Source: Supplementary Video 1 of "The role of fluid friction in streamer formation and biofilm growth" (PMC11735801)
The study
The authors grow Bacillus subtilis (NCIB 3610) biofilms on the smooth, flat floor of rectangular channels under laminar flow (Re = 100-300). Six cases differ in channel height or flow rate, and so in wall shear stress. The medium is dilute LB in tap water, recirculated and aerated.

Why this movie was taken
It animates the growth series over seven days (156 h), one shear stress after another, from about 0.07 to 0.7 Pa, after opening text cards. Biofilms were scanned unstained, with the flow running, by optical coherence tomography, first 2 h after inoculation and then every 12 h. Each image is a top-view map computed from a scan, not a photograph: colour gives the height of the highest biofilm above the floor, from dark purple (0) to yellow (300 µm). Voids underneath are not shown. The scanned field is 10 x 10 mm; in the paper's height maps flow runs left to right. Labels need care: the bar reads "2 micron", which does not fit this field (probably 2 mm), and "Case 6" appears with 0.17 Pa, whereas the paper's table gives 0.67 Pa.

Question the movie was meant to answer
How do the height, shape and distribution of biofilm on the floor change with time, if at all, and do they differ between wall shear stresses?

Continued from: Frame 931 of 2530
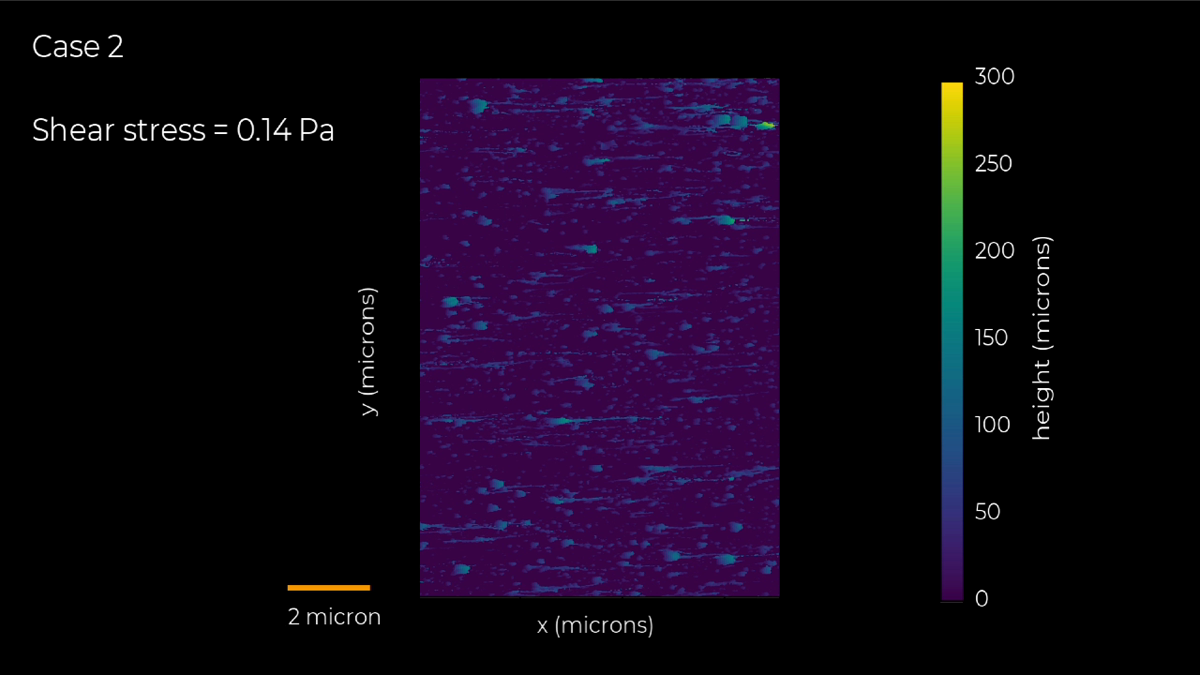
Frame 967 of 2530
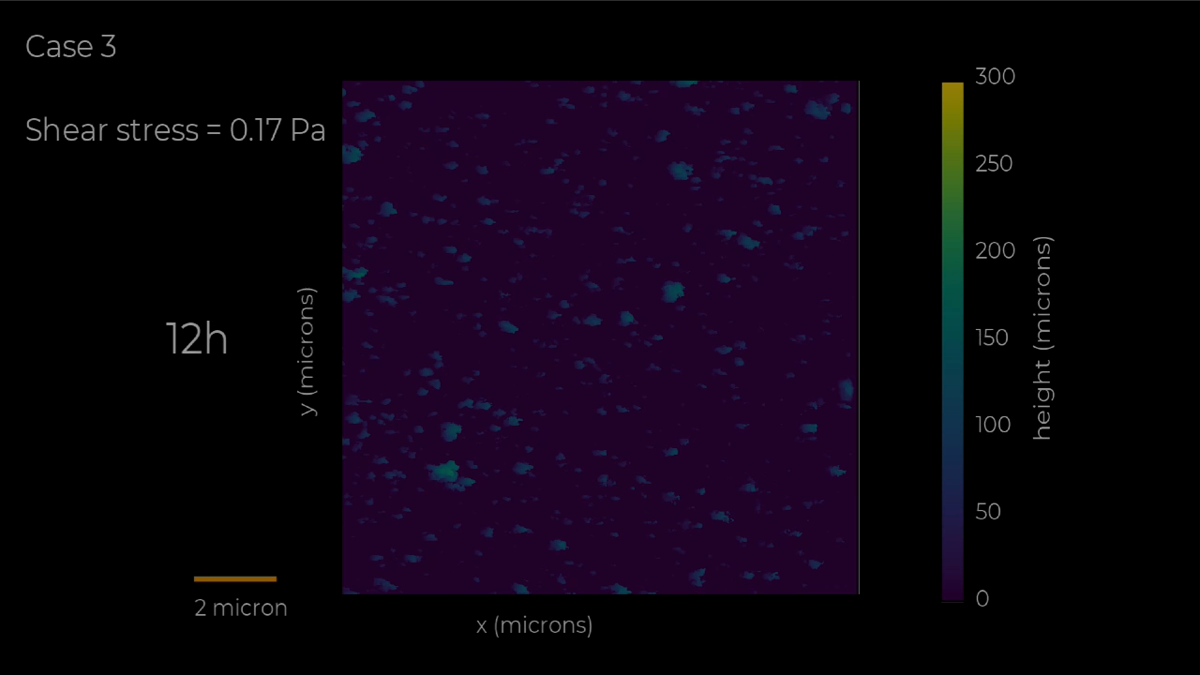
A third, separate biofilm begins here at 0.17 Pa, and *B. subtilis* establishes well despite the slightly higher drag. By 12 h it has scattered compact microcolonies across the floor, visibly more abundant and larger than at the same age under 0.14 Pa. That weakens my earlier suggestion that stronger drag caused the sparse start there; differences in inoculum, settled clumps or nutrient delivery now look at least as likely.

The largest clump is roughly 0.7 mm across if the bar is 2 mm, and the taller ones stand perhaps 120 to 180 µm, judged against the equally dimmed scale. Such size so early probably reflects matrix-bound aggregates that settled and then grew, although fast clonal growth could contribute.

Many patches are lobed or only slightly elongated, some taller toward their downstream side, and long streamers are absent. In the two earlier biofilms streamers developed after 12 h, so the matrix may not yet have had time to be drawn out.

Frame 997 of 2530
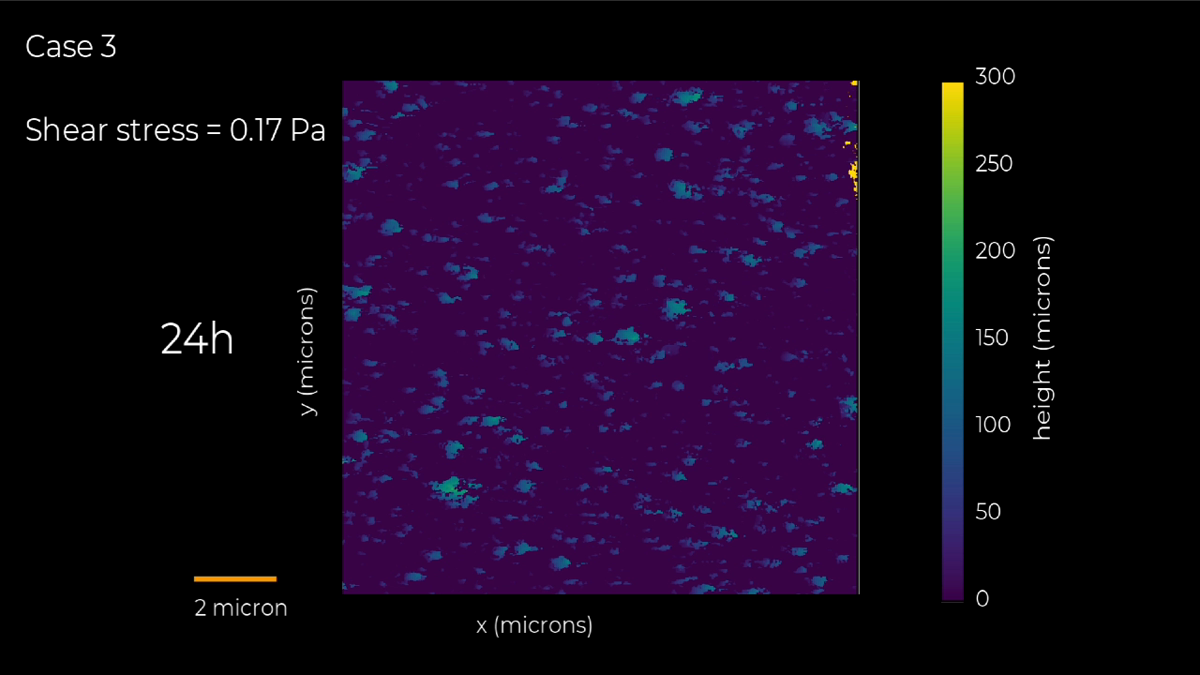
Between 12 and 24 h at 0.17 Pa, *B. subtilis* loses some young microcolonies while the rest grow. The whole pattern is offset by about 0.35 mm across the flow with its layout preserved, so the scan field probably moved and the colonies did not slide. Once the two maps are aligned, about one microcolony in ten has gone without trace, up to about 0.2 mm across, leaving bare-reading floor. No founder was lost over the same interval at 0.07 or 0.14 Pa. Matrix anchorage was therefore probably incomplete at 12 h here, and drag, or a disturbance when the channel was moved, could have released them.

The survivors spread more than they rise. The share of floor standing above 30 µm goes from about 5 to 8%, and small, low patches become more numerous, perhaps thin founders reaching detectable height or cells settling from the medium. The largest clump barely rises and its outline frays, whereas the tallest at 0.07 Pa gained about 100 µm over the same interval. Drag may be eroding its soft margin as fast as it grows, although flutter during scanning could also roughen the edges. Long streamers are still absent.

The isolated specks near 300 µm at the downstream edge appear too abruptly for ordinary growth; captured material, a lifted flap or a scan-edge error is more likely.

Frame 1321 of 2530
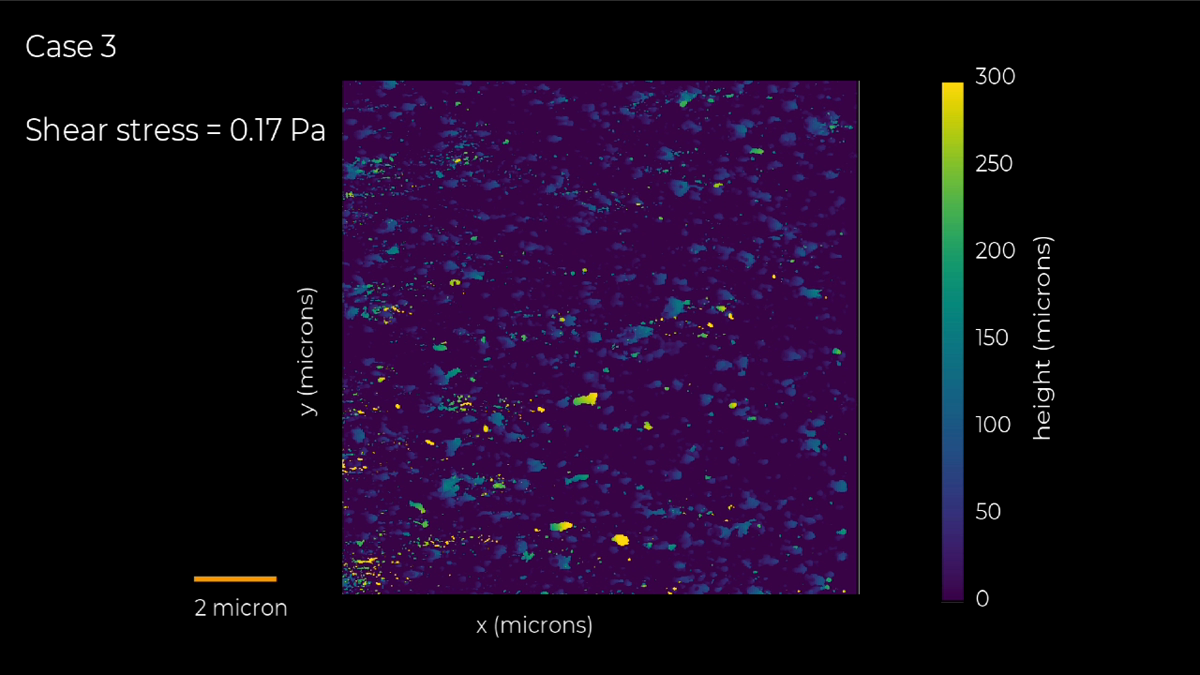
The 0.17 Pa biofilm shrinks, stalls, then spreads again and roughens, unlike the two earlier ones, which had built streamers and settled by about 60 to 72 h. Between 24 and 48 h surviving microcolonies keep their footholds while frayed edges smooth and heights fall by roughly a third; a few clumps that had arrived by 36 h are gone by 48 h. The share of floor standing above 30 µm drops from about 9 to 6% and stays there through 84 h. Drag is probably compacting soft matrix or eroding its loose margins, with growth too slow to compensate.

By 96 h the biofilm recovers. Patches broaden, many low ones become detectable, and the share passes 11% by 120 h. New nutrients or reseeding could explain so abrupt a restart; a small shift of the scan field at 96 h means a change in detection could add to it.

Over the same period broken, flow-aligned rows of specks about 150 to 300 µm high appear, first behind one clump at 96 h, then strongly from 120 to 132 h, densest toward the upstream edge. These are probably loose filaments lifted above the floor and fluttering during the scan; detached flocs passing in the recirculating medium could look similar. One compact tall body persists from 132 to 144 h and others join it, suggesting snagged aggregates or raised flaps. The map on screen when the time label disappears is still the 144 h one.

The tall downstream-edge signal becomes a straight-sided wedge and then vanishes, so I now favour a scan-edge error there.

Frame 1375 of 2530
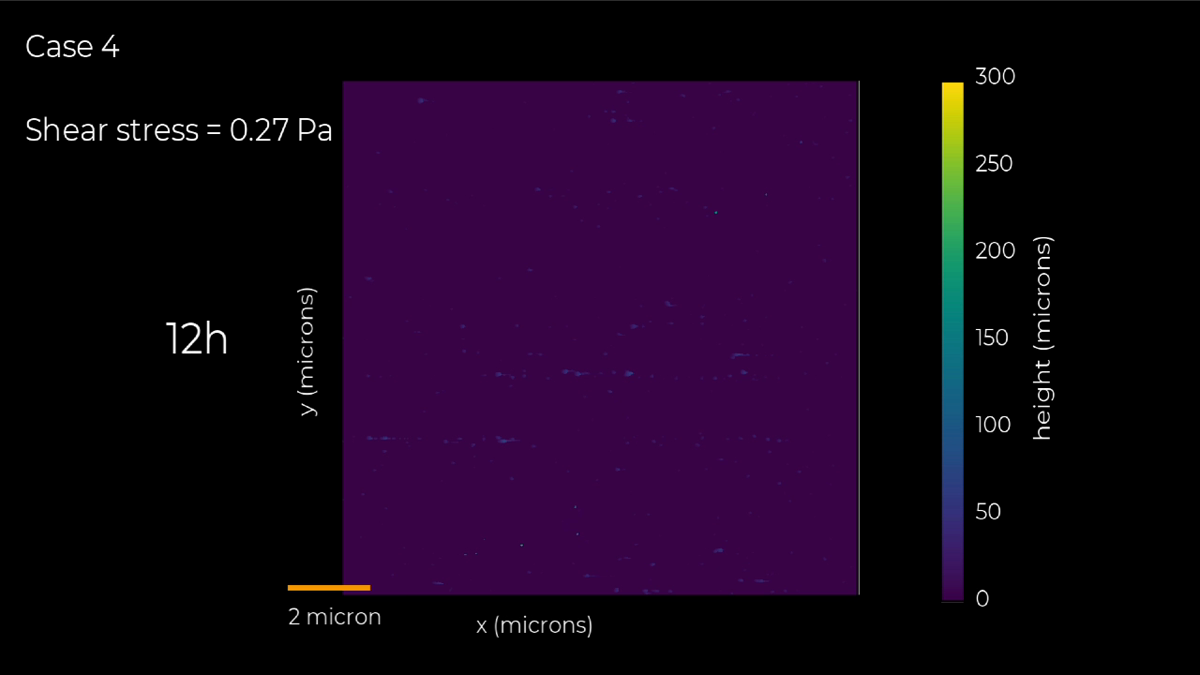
A fourth, separate biofilm is at 12 h under 0.27 Pa, so the bare floor marks a young community and not loss of the 0.17 Pa one. *B. subtilis* has gained its weakest visible foothold so far: small, low specks, mostly under about 80 µm high, the largest about 0.3 mm long if the bar is 2 mm. Stronger drag may be removing cells before matrix glues them down, or trimming young growth. However, early establishment has not fallen steadily with stress (0.17 Pa started better than 0.14 Pa), so inoculum or chance settlement may matter as much, and thin cell layers would still read as bare.

Many of the patches lie in narrow rows along the flow, two of them crossing much of the field. Cells or fragments shed upstream may have reattached downstream in the same lane, or a long filament may touch the floor at intervals; a surface scratch sheltering cells is also possible. Continuous streamers are not yet evident.

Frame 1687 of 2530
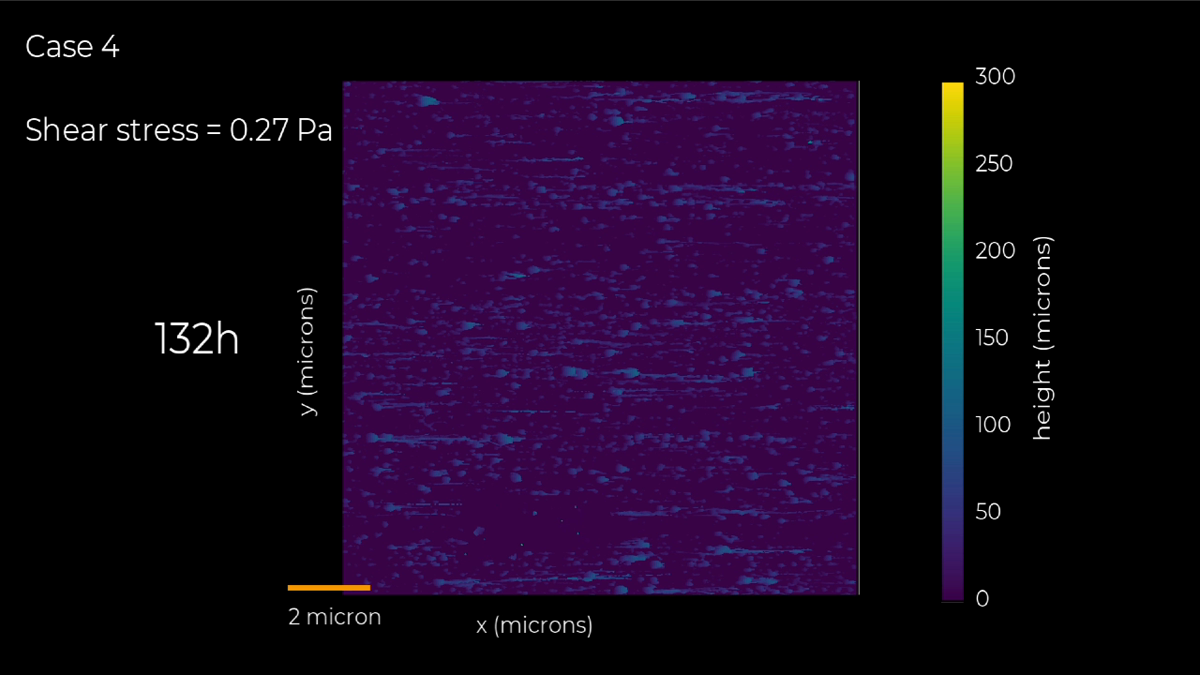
The biofilm at 0.27 Pa recovers from its weak start and then spreads slowly as a low, finely divided architecture. By 36 h the *B. subtilis* founders have thickened in place and many new patches read across the floor, so the poor foothold at 12 h was largely a delay. Newly detectable patches may be thin founders or reattached cells. By 60 to 72 h the founder rows have filled in and streamers trail downstream, some about 2 mm long.

From 72 to 132 h nearly all patches hold their places and the biofilm keeps expanding: the share of floor standing above 30 µm creeps from about 5 to 7% as new low patches and longer streamers appear, without the marked late roughening seen at 0.17 Pa. Heights hardly change, so gain goes into spread and not thickness. Most biomass stays below about 100 µm, and many microcolonies are wedges rising downstream, consistent with drag tilting or stretching anchored matrix. Stronger drag probably limits height through compaction or erosion while leaving anchorage intact and the floor open to new growth, though nutrient supply or smaller founding clumps could also keep the patches low.

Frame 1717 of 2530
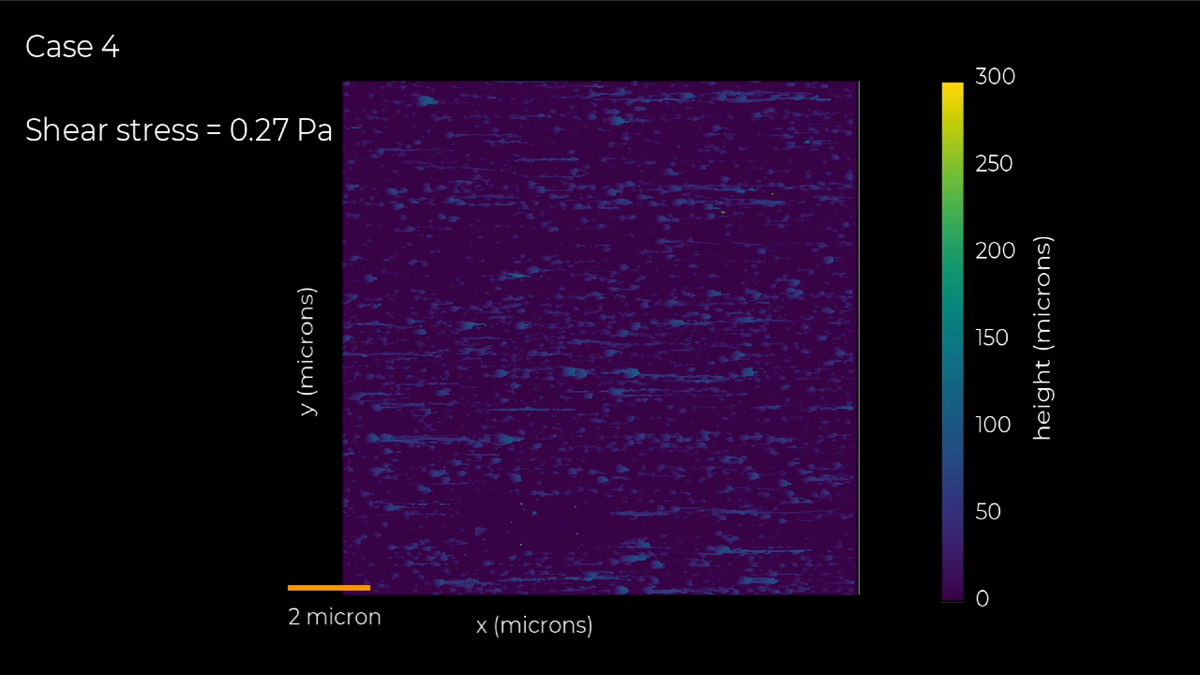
The biofilm at 0.27 Pa keeps its low, finely divided architecture and goes on spreading slowly from 132 h through 144 h into an unlabelled map that is probably 156 h. The wedge-shaped microcolonies keep their footholds and their heights, mostly below about 100 µm, and the long streamers and founder rows run along the same lanes. Meanwhile the share of floor standing above 30 µm rises from about 7 to 8%, as low patches and streamers reach detectable height. Growth or recruitment therefore still slightly exceeds loss, and no large-scale sloughing is visible.

The matrix apparently still anchors week-old clumps under nearly four times the lowest stress. The steady height of the older patches could mean continued division balanced by erosion, with new biomass going into spread, or starvation or sporulation inside them while younger patches grow.

Isolated specks well over 200 µm high flicker in and out at a few fixed spots, as they did in earlier scans. They are too small and abrupt for colony growth, so lifted filament tips or scan noise are likelier, and they remain far sparser than the late roughening at 0.17 Pa. That roughening therefore does not simply increase with stress.

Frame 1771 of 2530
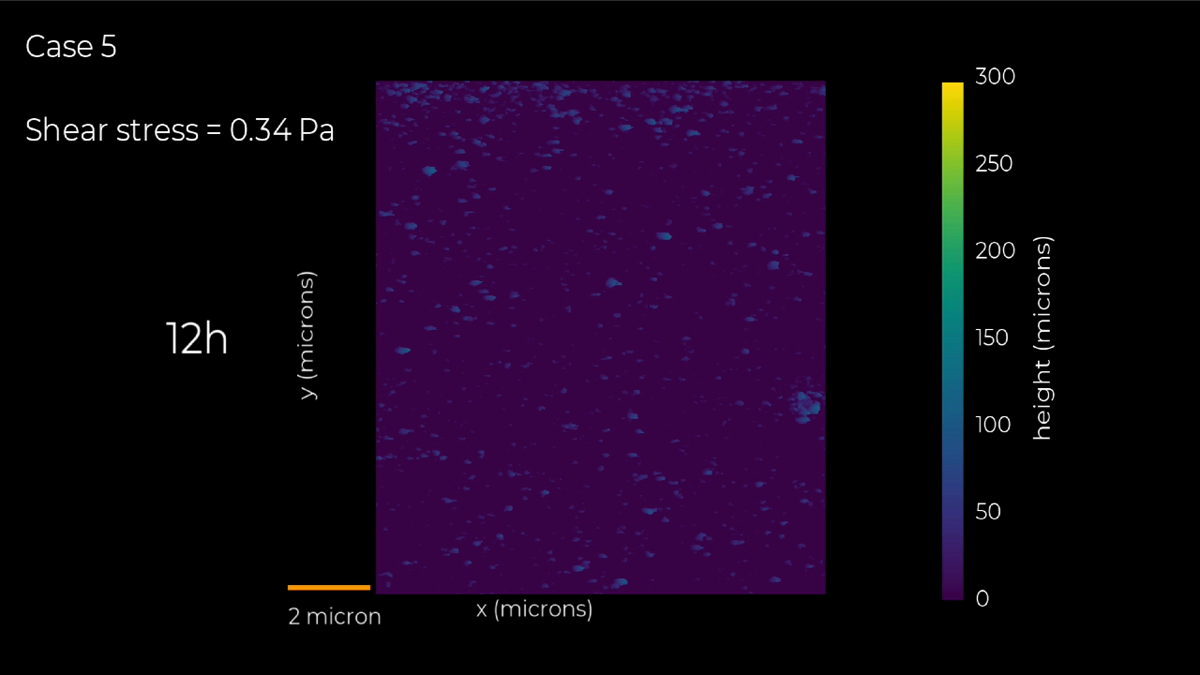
A fifth, separate biofilm begins here at 0.34 Pa, and *B. subtilis* gains a better early foothold than it did at 0.27 Pa. By 12 h many compact microcolonies are anchored, nearly all under about 105 µm high, even though this map covers a shorter stretch of floor along the flow. Early establishment again fails to fall with stress, so inoculum, chance settlement or nutrient supply probably matters at least as much as drag.

Microcolonies crowd along one lateral side of the field, where they cover about three times as much floor as elsewhere. If a sidewall lies nearby, slower flow there could help cells stay; uneven settling of the inoculum would look the same.

Near the downstream edge sits a rough, lobed body, roughly 0.6 mm across. It dwarfs its neighbours, so it is more probably a settled or captured aggregate than one founder's clone.

Several microcolonies already rise downstream, consistent with drag tilting soft, anchored matrix, but long streamers have not formed.

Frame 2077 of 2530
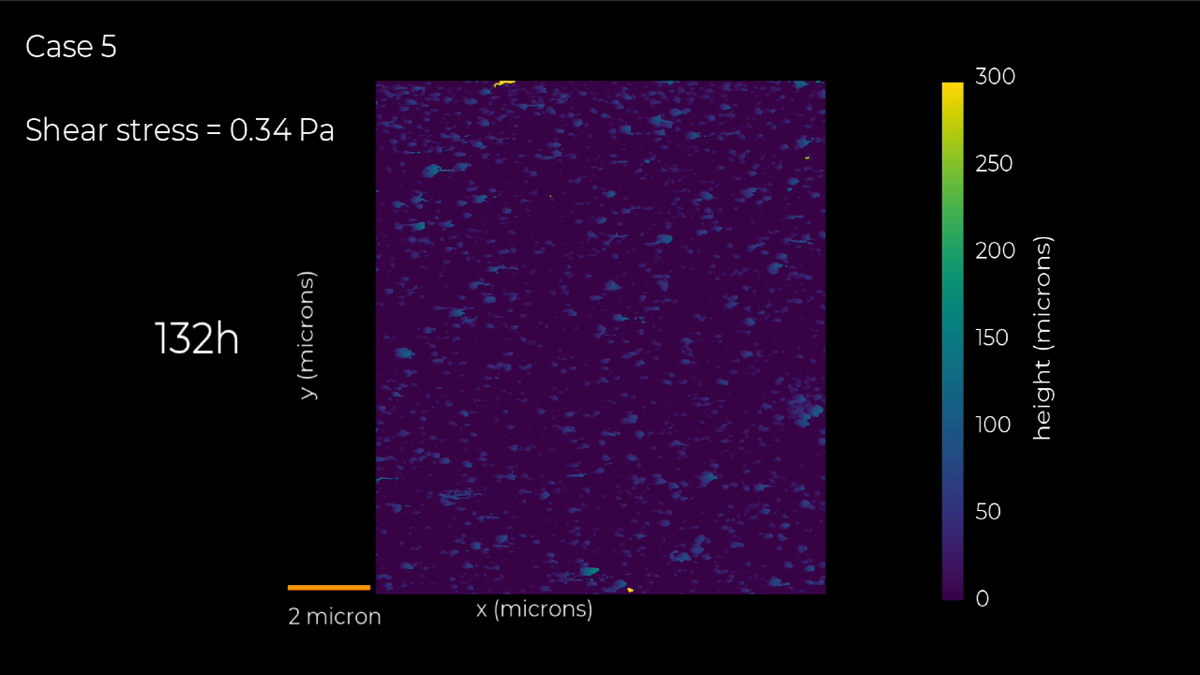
The biofilm at 0.34 Pa thickens slowly and fills in late, staying a field of small, separate microcolonies. Nearly all *B. subtilis* founders keep their footholds from 12 to 132 h, so the matrix anchors them well, though a few small ones vanish between scans and one clump ends up about 0.4 mm downstream between 84 and 96 h. Most biomass stays below about 120 µm.

Modest thickening by 24 h is followed by a standstill to 84 h, with about 3% of the floor above 30 µm. In the next 12 h that share jumps to 4%, then climbs steadily past 5% by 132 h as patches broaden and new low ones read across the floor. The restart comes at the same scan as the recovery at 0.17 Pa, so a shared cause such as renewed medium is possible; shed cells reseeding the floor, or thin founders finally reaching detectable height, would also fit. A slight shift of the scan field at 96 h means part of the step could come from detection.

Many microcolonies rise downstream, as does the large lobed body, which persists and thickens somewhat after 84 h. Tails appear mainly after 96 h and stay within about 1 mm, so drag may be breaking streamers before they lengthen, or smaller clumps supply less material. Founder crowding along one side becomes less distinct as the floor fills. The saturated marks at the lateral edges are probably scan-edge errors.

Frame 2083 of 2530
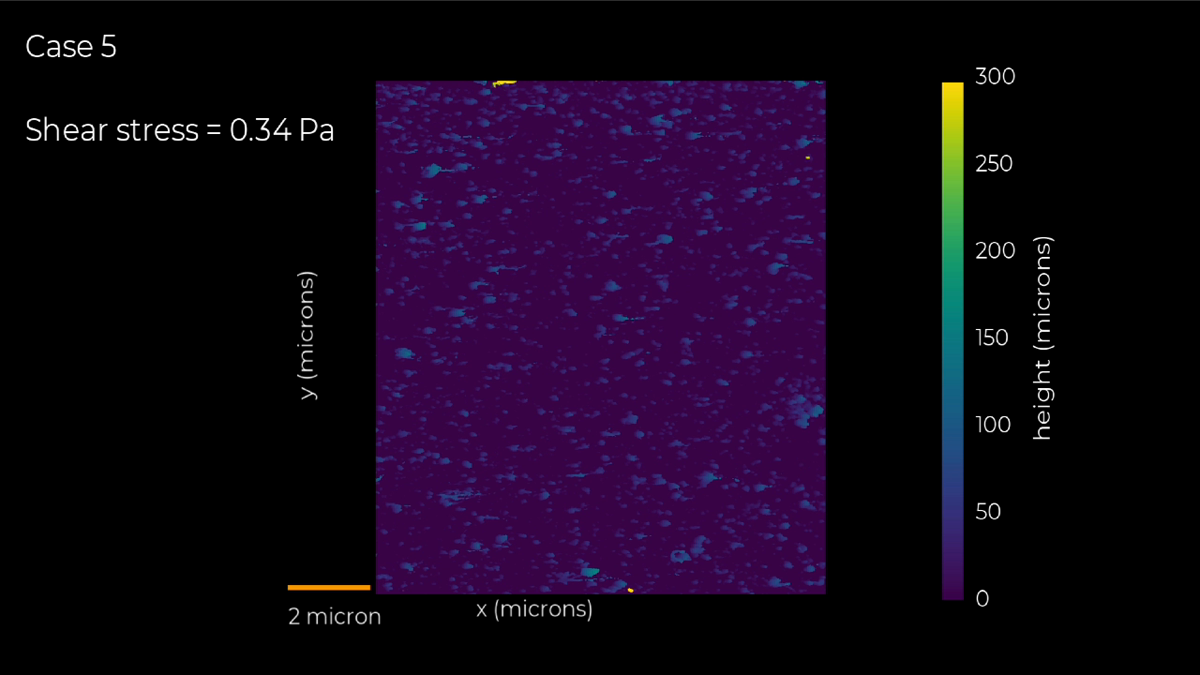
The biofilm at 0.34 Pa keeps its architecture and continues to fill in from 132 h into the next map, whose time label is missing (probably 144 h). *B. subtilis* microcolonies hold the same footholds at nearly the same heights, mostly below about 120 µm, while the number of distinct patches and the share of floor above 30 µm each rise by about a tenth, close to the pace of the preceding days. No microcolony of any size is lost. Growth or recruitment therefore still exceeds erosion almost a week after inoculation, and the new biomass goes into low patches and short tails; the unchanged height of the older colonies could still mean erosion at their tops, or starvation within.

The large lobed body near the downstream edge keeps both its upstream lobes and its taller downstream part, and reads slightly thicker, so drag has not visibly trimmed it. Anchorage at about five times the lowest stress thus still holds, even though the colonies remain low.

